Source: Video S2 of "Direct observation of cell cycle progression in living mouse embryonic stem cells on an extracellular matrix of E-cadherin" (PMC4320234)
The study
The authors derive mouse embryonic stem cells from Fucci2 knock-in mice, which carry fluorescent cell cycle reporters, and culture them on glass coated with E-cad-Fc, a recombinant fusion of the E-cadherin extracellular domain and an IgG Fc domain used as an artificial extracellular matrix. The coating is meant to help imaging of individual cells. A companion movie shows the same line on mouse embryonic fibroblast feeders.

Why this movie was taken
It follows the cells on E-cad-Fc under proliferation, not differentiation, conditions. Single panel: grey is transmitted light (differential interference contrast), overlaid with fluorescence. Green is mVenus-hGem(1/110), a nuclear reporter of S/G2/M phases; the line also carries mCherry-hCdt1(30/120), a red nuclear reporter of G1. Computer-assisted microscope (Olympus LCV110), one image every 30 min for 20 h; the printed clock runs from 00:00 to 20:00 (h:min). Scale bar 100 µm, as given in the caption.

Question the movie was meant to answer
On this coating, can individual cells be followed over time, and what happens to their shape, position, number and reporter signal?

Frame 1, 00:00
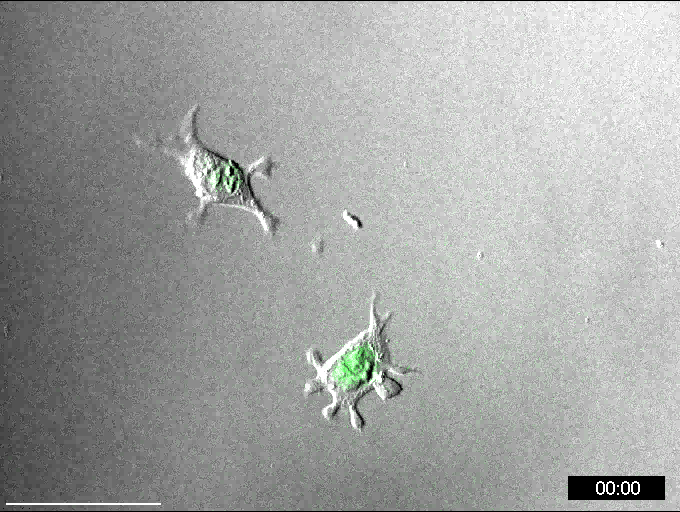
Two mouse embryonic stem cells are attached singly to E-cad-Fc, roughly 150 µm apart, instead of packed into the compact colonies these cells usually form. Colonies normally cohere because E-cadherin on one cell binds E-cadherin on the next, with catenins coupling it to actin. Here the coating offers the same binding partner from below, so adhesion probably goes to the substrate. Other mouse ES lines on this coating also stay scattered, with many pseudopodia (PMC1762325). Both cells fit that reading: they are flattened and extend several protrusions, some thin and tapering, others with broad, club-like ends that are probably gripping or probing the coating.

Each nucleus carries mVenus-hGem, which most likely places both cells in S, G2 or early M. In somatic cells the ubiquitin ligase APC/C destroys this geminin fragment from late mitosis through G1, and it builds up again once S phase begins. Mouse ES cells restrain APC/C, and their own geminin persists in G1 (PMC3083515), so the reporter has to prove itself at a division here. The lower cell's nucleus is brighter, so it may be further into S/G2, although expression level or focus could also differ. Neither cell has rounded up for mitosis. Mouse ES cells in serum and LIF have a G1 of about 2 h and a cycle of 11 to 14 h (PMC6541595), so 20 h should allow at least one division each. The test is whether daughters lose and regain the reporter, and whether they separate or cluster.

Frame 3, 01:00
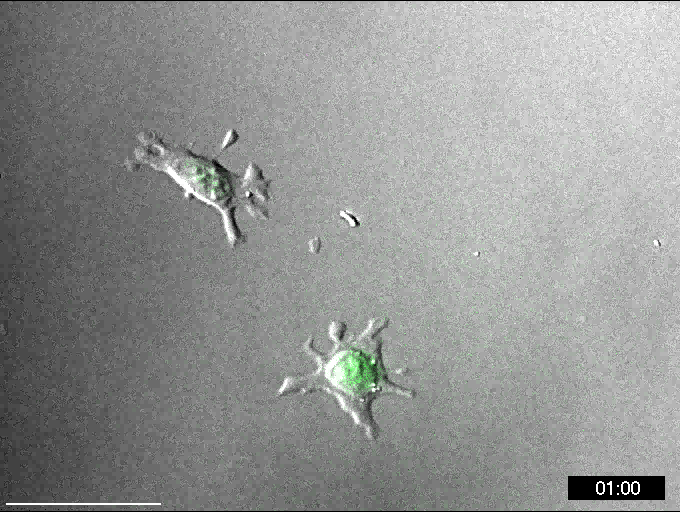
Both cells are crawling or probing rather than dividing, and they rebuild nearly all their protrusions within an hour. Adhesion to E-cad-Fc must therefore be reversible, with actin probably pushing new arms out while myosin pulls others in.

The upper cell turns this activity into polarity. Its several arms give way to an elongated body with a broad leading lobe facing away from the other cell, and its nucleus shifts toward the lobe by about 12 µm. One thick arm still holds on at the rear. Beside it, a spread patch and a teardrop-shaped tip stay on the coating, joined to the body by thin links at most. They are probably adhesions releasing late, which would fit tight binding to the substrate.

The lower cell extends arms on all sides and its body hardly moves, perhaps because the pulls balance. Its body looks rounder and more compact, which could be contraction or an early approach to mitosis, but the spread arms argue against full mitotic rounding. Both nuclei keep mVenus-hGem, so there is no sign that either has entered G1.

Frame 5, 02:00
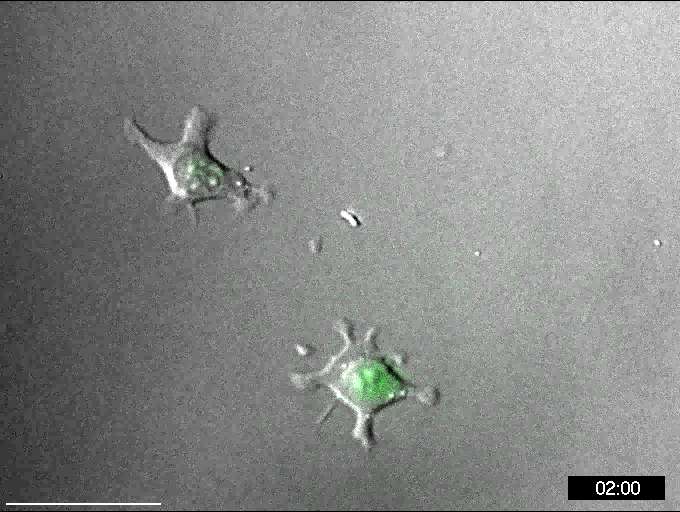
Both cells are still migrating in interphase, and the lower one has now broken its balance: its nucleus moves about 12 µm away from the upper cell. Its body flattens into a diamond drawn out between club-ended arms, which weakens the idea that its earlier compact shape was an approach to mitosis. A small piece and a thin straight strand lie on the side it is leaving. They are probably adhesions and a retraction fibre that E-cad-Fc holds while the body is pulled forward.

The upper cell loses its single leading lobe, which first splits into slender arms and then spreads into a two-pronged front; rival protrusions are probably competing for the actin machinery. The nucleus advances only slightly, while the rear patch stays in place. That patch now looks connected to the body, so it was a trailing part of the cell, and its grip may be slowing the advance.

Both nuclei retain mVenus-hGem, which fits S or G2. Round bodies in the upper nucleus are probably nucleoli; they argue against mitosis, when nucleoli disassemble, but cannot separate one interphase stage from another.

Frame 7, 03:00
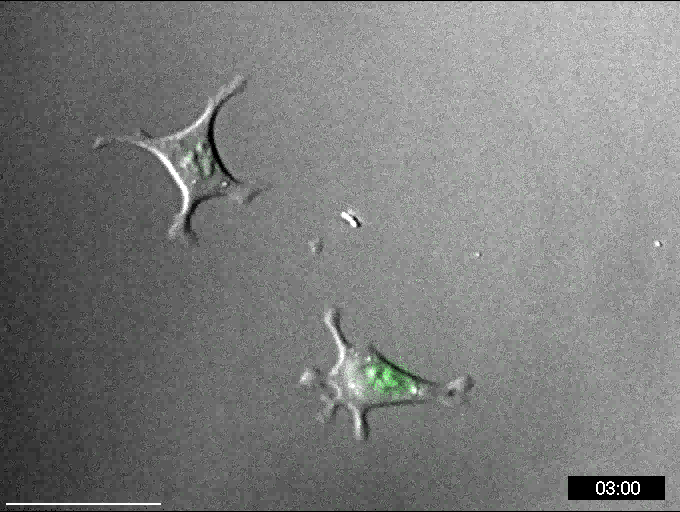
The lower cell has turned its earlier shift into directed crawling. Its body narrows to a wedge along its line of travel, the front arm reaches about 20 µm farther, and the nucleus advances roughly another 9 µm. The nucleus tapers toward that arm, so actomyosin pulling on the front grip is probably dragging and squeezing it forward. On the trailing side, many fine projections come and go before fewer, thicker arms remain. By 02:30 fine filaments lie where the small piece was and only a short segment of the strand remains; by 03:00 a forked arm lies near the strand's place, while another blob beside the rear still looks separate. The rear is therefore being reworked, and the apparent fragments may be parts of the cell joined by links too thin to see.

The upper cell spreads into a four-cornered star with concave edges, as expected when a contractile cortex is stretched between a few firm anchors. Competing pulls let its nucleus advance only about 8 µm. Its mVenus-hGem looks fainter, perhaps because the nucleus is thinner or differently focused; the signal persists without mitotic rounding, arguing against G1 entry. The lower nucleus stays bright.

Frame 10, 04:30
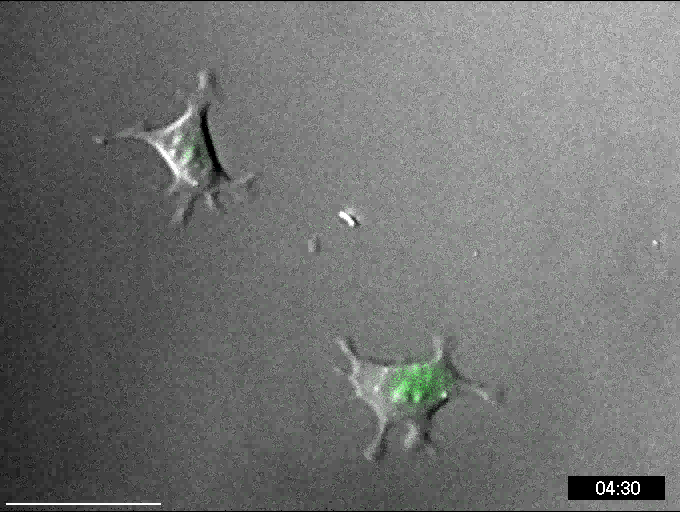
The lower cell completes a crawling step: front and rear both advance roughly 20 µm, and so does the nucleus. Its wedge first loses the thick arms and puts out many short projections. The body then spreads into a broad polygon with new arms at the front and sides. This suggests that the rear grips on E-cad-Fc let go while new ones form ahead, so strong binding does not trap the cell. The nucleus becomes rounder as the body widens, supporting the idea that its earlier taper was reversible squeezing by tension.

The upper cell is still held by competing arms, and its nucleus advances only about 8 µm. A shorter arm replaces one long corner, the rear corner frays into several thin projections and the body narrows, probably as contraction outpaces some anchors.

The nuclei are now about 210 µm apart. Both retain mVenus-hGem. The lower stays much brighter, but the upper regains signal it had lost at 03:00, so that dip was probably flattening or focus rather than reporter destruction. Neither cell rounds up, so both remain most likely in S/G2.

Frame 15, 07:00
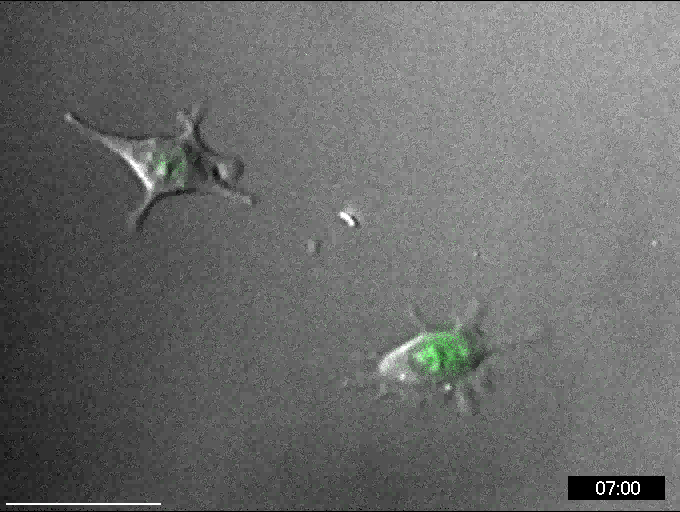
The upper cell's tug-of-war shifts toward the side facing away from its neighbour, without one arm winning outright. The arm on that side lengthens by roughly 20 µm and holds, and in the second half of the interval the nucleus moves about 15 µm. Only about half of that shift is toward the long arm; the rest is sideways, toward another arm, as the arm on the opposite flank shortens. The body is therefore probably settling between the remaining pulls once one of them weakens. Behind, the arms keep being rebuilt: one piece looks nearly detached, then a thick arm and finally a bulbous lobe occupy that side, so the rear is still active rather than simply retracting.

The lower cell turns: its nucleus first continues in its earlier direction, then swings sideways, moving about 25 µm in all. Its broad polygon contracts into a compact teardrop fringed by thin, radiating projections, which may be new probes or retraction fibres. This could precede mitotic rounding, but a similar compaction at 01:00 reversed, and the body is still elongated.

Both nuclei retain mVenus-hGem, the lower far brighter, so there is no sign that either cell has entered G1.

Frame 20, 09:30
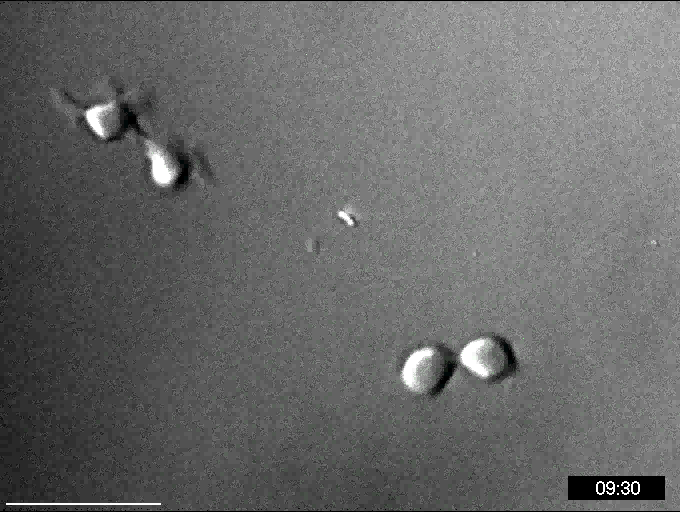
Both cells have just divided: each was a single spread interphase cell at 09:00, and by 09:30 two compact daughters stand in its place. Mitotic rounding, chromosome separation and most of cytokinesis must fall largely within this half hour, so the sampling misses them. The earlier signs were modest: the upper cell pulled in its side arms to become a two-ended spindle, and the lower one respread and crawled on before partly compacting.

mVenus-hGem falls to background in the upper daughters and to a few per cent at most of the mother's level in the lower ones, as expected when APC/C sends the geminin fragment to the proteasome in late mitosis. Endogenous geminin is reported to survive G1 in mouse ES cells (PMC3083515), so the loss shows that the fragment is still cleared here, not that geminin itself is. The daughters are therefore probably finishing mitosis or entering early G1; no mCherry-hCdt1 is visible yet.

Each pair lies within about 10 degrees of its mother's long axis, so cell shape or persisting grips on E-cad-Fc probably oriented the spindle. The lower daughters are smooth and rounded, whereas the upper ones retain or are already rebuilding projections and share a thin link, possibly a midbody bridge. The near-simultaneous divisions weaken my initial idea that brighter reporter marked the more advanced cell.

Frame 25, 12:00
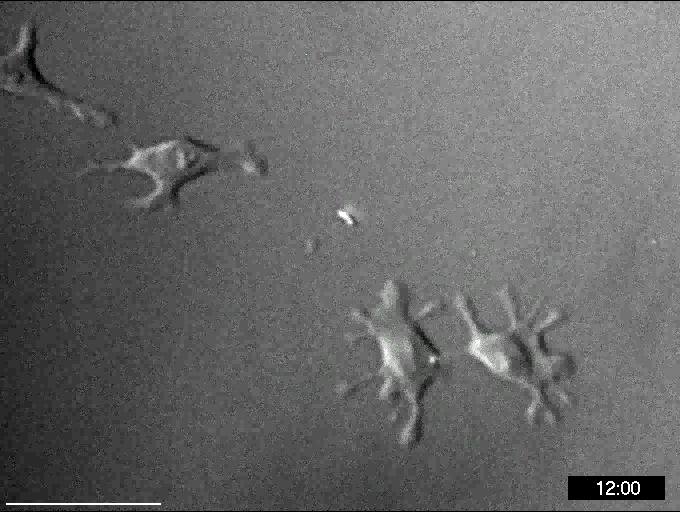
All four daughters return to interphase spreading and separate from their sisters instead of forming colonies. By 10:00 each has rebuilt arms on E-cad-Fc; one lower daughter keeps a rounded body longer and flattens later. This fits adhesion and actin remodelling resuming as mitotic rounding is reversed.

The upper sisters move from about 47 to 120 µm apart, mainly because the outer one polarizes and crawls partly out of view, trailing a long tail; its sister shifts back and forth with little net gain. The lower sisters taper toward each other, with a visible gap at 11:00, and end about 65 µm apart. A bright dot persists on one daughter's sister-facing side, possibly a midbody remnant inherited after abscission. Binding to the coating probably outcompetes sister-sister adhesion.

Nuclear mVenus-hGem shows no recovery, so the daughters are most likely in G1, or in S too early for detectable reporter. No mCherry-hCdt1 appears either. A short G1, about 2 h in serum and LIF (PMC6541595), may leave little time for it to accumulate and mature, or it may be too dim for, or left out of, this overlay. Its absence therefore says little about the phase.

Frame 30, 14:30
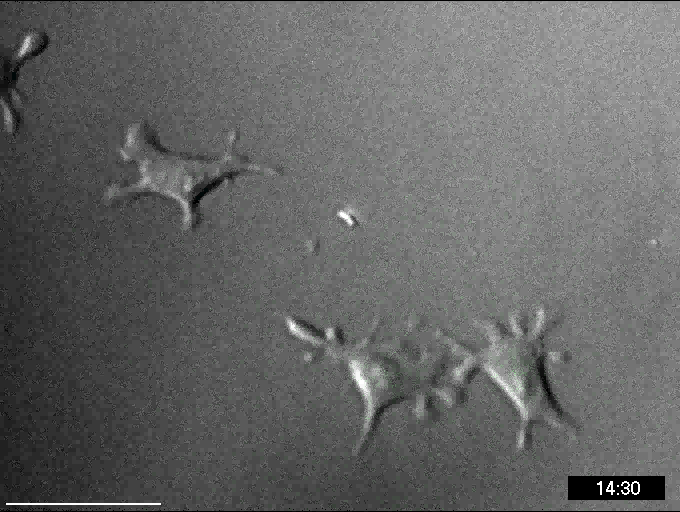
The lower sisters are probably entering S phase. mVenus-hGem starts to rise above its post-division level at about 13:00 and marks both nuclei faintly but consistently by 14:30, so the return begins some 3.5 to 4 h after division, as expected when APC/C switches off and newly made geminin reporter survives. The reporter needs time to build up, so S phase may have begun earlier, which would fit the G1 of about 2 to 4 h estimated for mouse ES cells (PMC3083515). The upper sister still in view shows no clear signal. No mCherry-hCdt1 appeared, so G1 is inferred only from the missing mVenus-hGem.

The same two sisters now meet without clustering. Their arms touch by 13:00, part by 13:30 and touch again from 14:00, when one cell spreads a broad, ruffled front toward the other. Yet their bodies end farther apart, about 80 µm, so any E-cadherin contact is probably too small or brief to overcome grip on the coating.

The inner upper sister narrows into a two-ended spindle, then respreads with four corners and little net travel. Its outer sister withdraws its tail and moves largely out of view.

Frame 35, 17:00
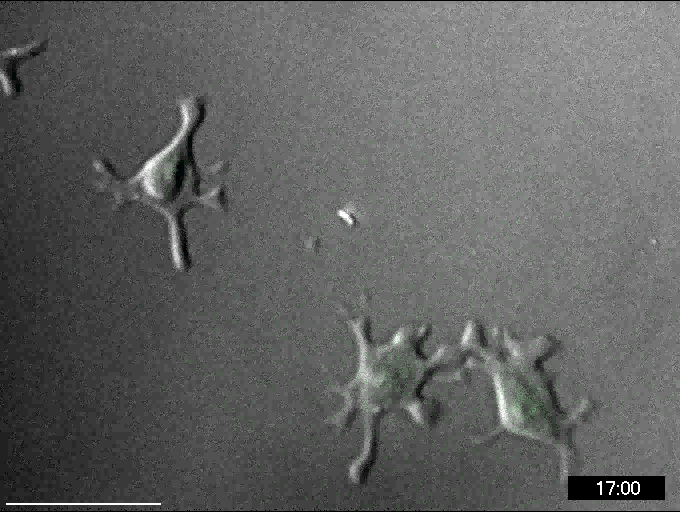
The inner upper sister has now probably entered S phase too: faint mVenus-hGem first rises above background in its nucleus at about 15:00 and is clear by 17:00, while the lower sisters' nuclear signal strengthens, as expected if geminin reporter keeps accumulating with APC/C off. Its return comes about two hours after theirs although both mothers divided within the same half hour. A longer G1 is possible, but weaker reporter expression may explain the delay, since this cell's mother carried only about a third of the lower mother's signal or less and a dim nucleus would cross the detection limit later. The body narrowing around the nucleus could also concentrate the signal.

The lower sisters repeat their brief encounters. The broad front that reached across narrows to a taper at 15:00, then breaks into separate arms, leaving a clear gap by 15:30; arms meet again by 16:30. The bodies stay about 90 µm apart, so contact still does not build a stable junction strong enough to draw them together.

The upper sister replaces its four-cornered shape with two long opposing arms and smaller side projections. Its nucleus shifts about 10 to 15 µm along that axis by 15:00, then returns, so net travel is small, probably because pulls that are briefly uneven balance again.

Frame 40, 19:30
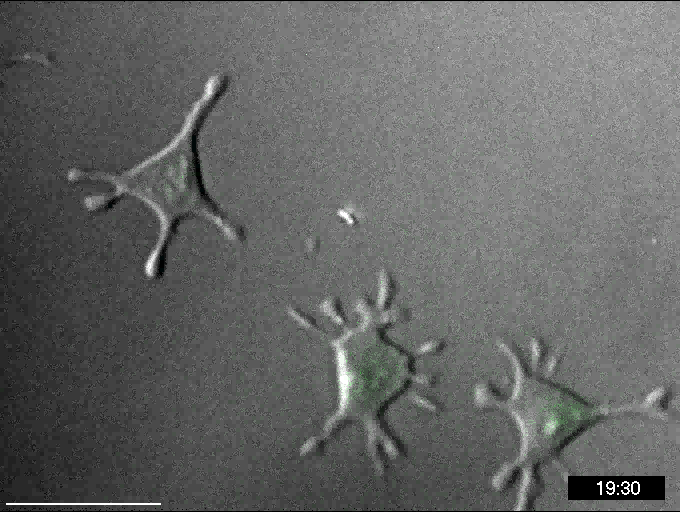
The three daughters in view are most likely progressing through S phase: mVenus-hGem brightens by roughly half in both lower nuclei, the outer one remaining the brightest, as expected while APC/C stays off. The upper nucleus stays faint, but its signal persists as the cell flattens, which weakens the idea that compaction alone made it visible at 17:00. None has divided again, ten hours after birth.

The lower sisters now give up their contact. Their arms still meet at 17:30, but the bridging projections break into small pieces and a gap remains from 18:30. The nuclei end about 125 µm apart, up from 90. The inner sister rounds briefly, then stretches and respreads with its reporter intact, so this was not mitosis. The outer sister extends a long arm away from its sibling, and its nucleus shifts to that arm's base, suggesting traction on E-cad-Fc draws it outward.

The upper sister pulls into a concave-sided star, replacing arms while its nucleus moves only about 10 µm, again fitting balanced tension.

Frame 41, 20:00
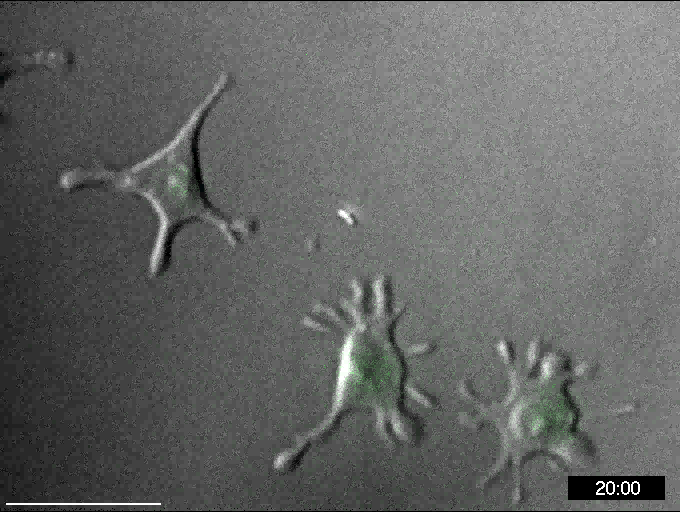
The outer lower sister loses the outward grip that seemed to be drawing it away. Its long arm is gone except for a faint strand on the E-cad-Fc, its nucleus shifts about 10 µm back toward its sister, and its body becomes compact with short projections all round. This fits traction through that arm: once an anchor fails or is withdrawn, the remaining pulls probably recoil the nucleus. The inner sister extends one arm about 15 µm farther away from its sibling, but its nucleus has not followed. A gap still separates the two.

The upper sister keeps its star shape and position, and more of its outer sibling reaches back into view.

mVenus-hGem persists in all three visible nuclei without mitotic rounding, so they probably remain in S/G2. Over 20 h, two cells became four, and three stayed individually traceable. The coating allowed division while keeping cells motile and largely separate; G1 was inferred only from reporter loss, because mCherry-hCdt1 never appeared in this overlay.

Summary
Mouse ES cells on E-cad-Fc live singly, probably because their E-cadherin grips the coating rather than neighbouring cells; earlier work on this coating also found scattered, amoeba-like ES cells (PMC1762325). Actin protrusion and myosin contraction probably make and break these grips. Unbalanced pulls move the cell, as in the lower cell's crawl from 02:00 to 04:30, while balanced pulls stretch it into a slow-moving star (upper cell, 03:00).

Both mothers carry mVenus-hGem until 09:00, consistent with S/G2. By 09:30 each has become two compact daughters with almost no reporter, as expected when APC/C destroys the geminin fragment in late mitosis. The daughters respread and separate by 12:00. mVenus-hGem begins to rise in the lower sisters at about 13:00 and in the inner upper sister at about 15:00, suggesting S-phase entry, then persists or brightens to 20:00. The lower sisters touch repeatedly from 13:00 but separate by 18:30 without clustering. The outer upper sister spends much of this time out of view. No second division is seen.

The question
Partly, and clearly for most points. Individual cells can be followed: two at 00:00 become four by 09:30, and three remain traceable to 20:00, although one largely leaves the field. In the companion movie on feeders, the same line grows into bright, merged colonies in which single nuclei are hard to separate, which supports the coating's use for imaging. Shape cycles between spread, wedge or star forms (00:00, 03:00), compact daughters (09:30) and respread cells (14:30, 20:00). Position changes by crawling and by sisters separating. mVenus-hGem is present before division, nearly absent at 09:30, faint at 14:30 and clearer at 20:00.

G1 is not shown directly, because mCherry-hCdt1 is never visible; it does appear in the companion differentiation movie, so here it may be too weak or not displayed. Two mothers, 30-min sampling and a comparison only with separate recordings limit conclusions about timing or the coating's effect. Distances rest on the printed bar, which makes the rounded daughters about 30 µm across, larger than rounded undivided cells (about 23 µm) by the bar of the differentiation movie; absolute distances may be overestimated, though relative ones hold.

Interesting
1. Both mothers divide within the same half hour. They could be sisters sharing cell cycle timing, since sister mouse ES cells have correlated cycle lengths (PMC6541595), or this could be chance; confidence in any link is low. The upper lineage is also dimmer before and after division, perhaps through inherited expression level. Longer lineage tracking, comparing sister with unrelated pairs, would test both.

2. Each daughter pair lies within about 10 degrees of its mother's long axis. Remaining adhesions may orient the spindle, as retraction fibres are proposed to do elsewhere, but the cell cortex can also carry this information (PMC7521479); confidence is moderate for the alignment, low for the mechanism. Micropatterned E-cad-Fc, with imaging of spindles and retraction fibres and depletion of the spindle-orienting protein LGN, would test it.

3. Daughters show little or no reporter for about 3.5 h in the lower pair and 5.5 h in the dimmer upper sister. Estimates of mouse ES cell G1 run from about 2 h (PMC6541595) to 2 to 4 h (PMC3083515), so the lower pair's gap needs no lengthened G1, and the upper one may include early S phase with undetectable mVenus-hGem. More striking is that the reporter is cleared at all, because endogenous geminin persists in G1 of these cells (PMC3083515); the fragment may be degraded more readily than the whole protein, with low confidence. Live PCNA imaging or EdU pulses would time S-phase entry, and staining endogenous geminin in reporter-negative daughters would test the difference.

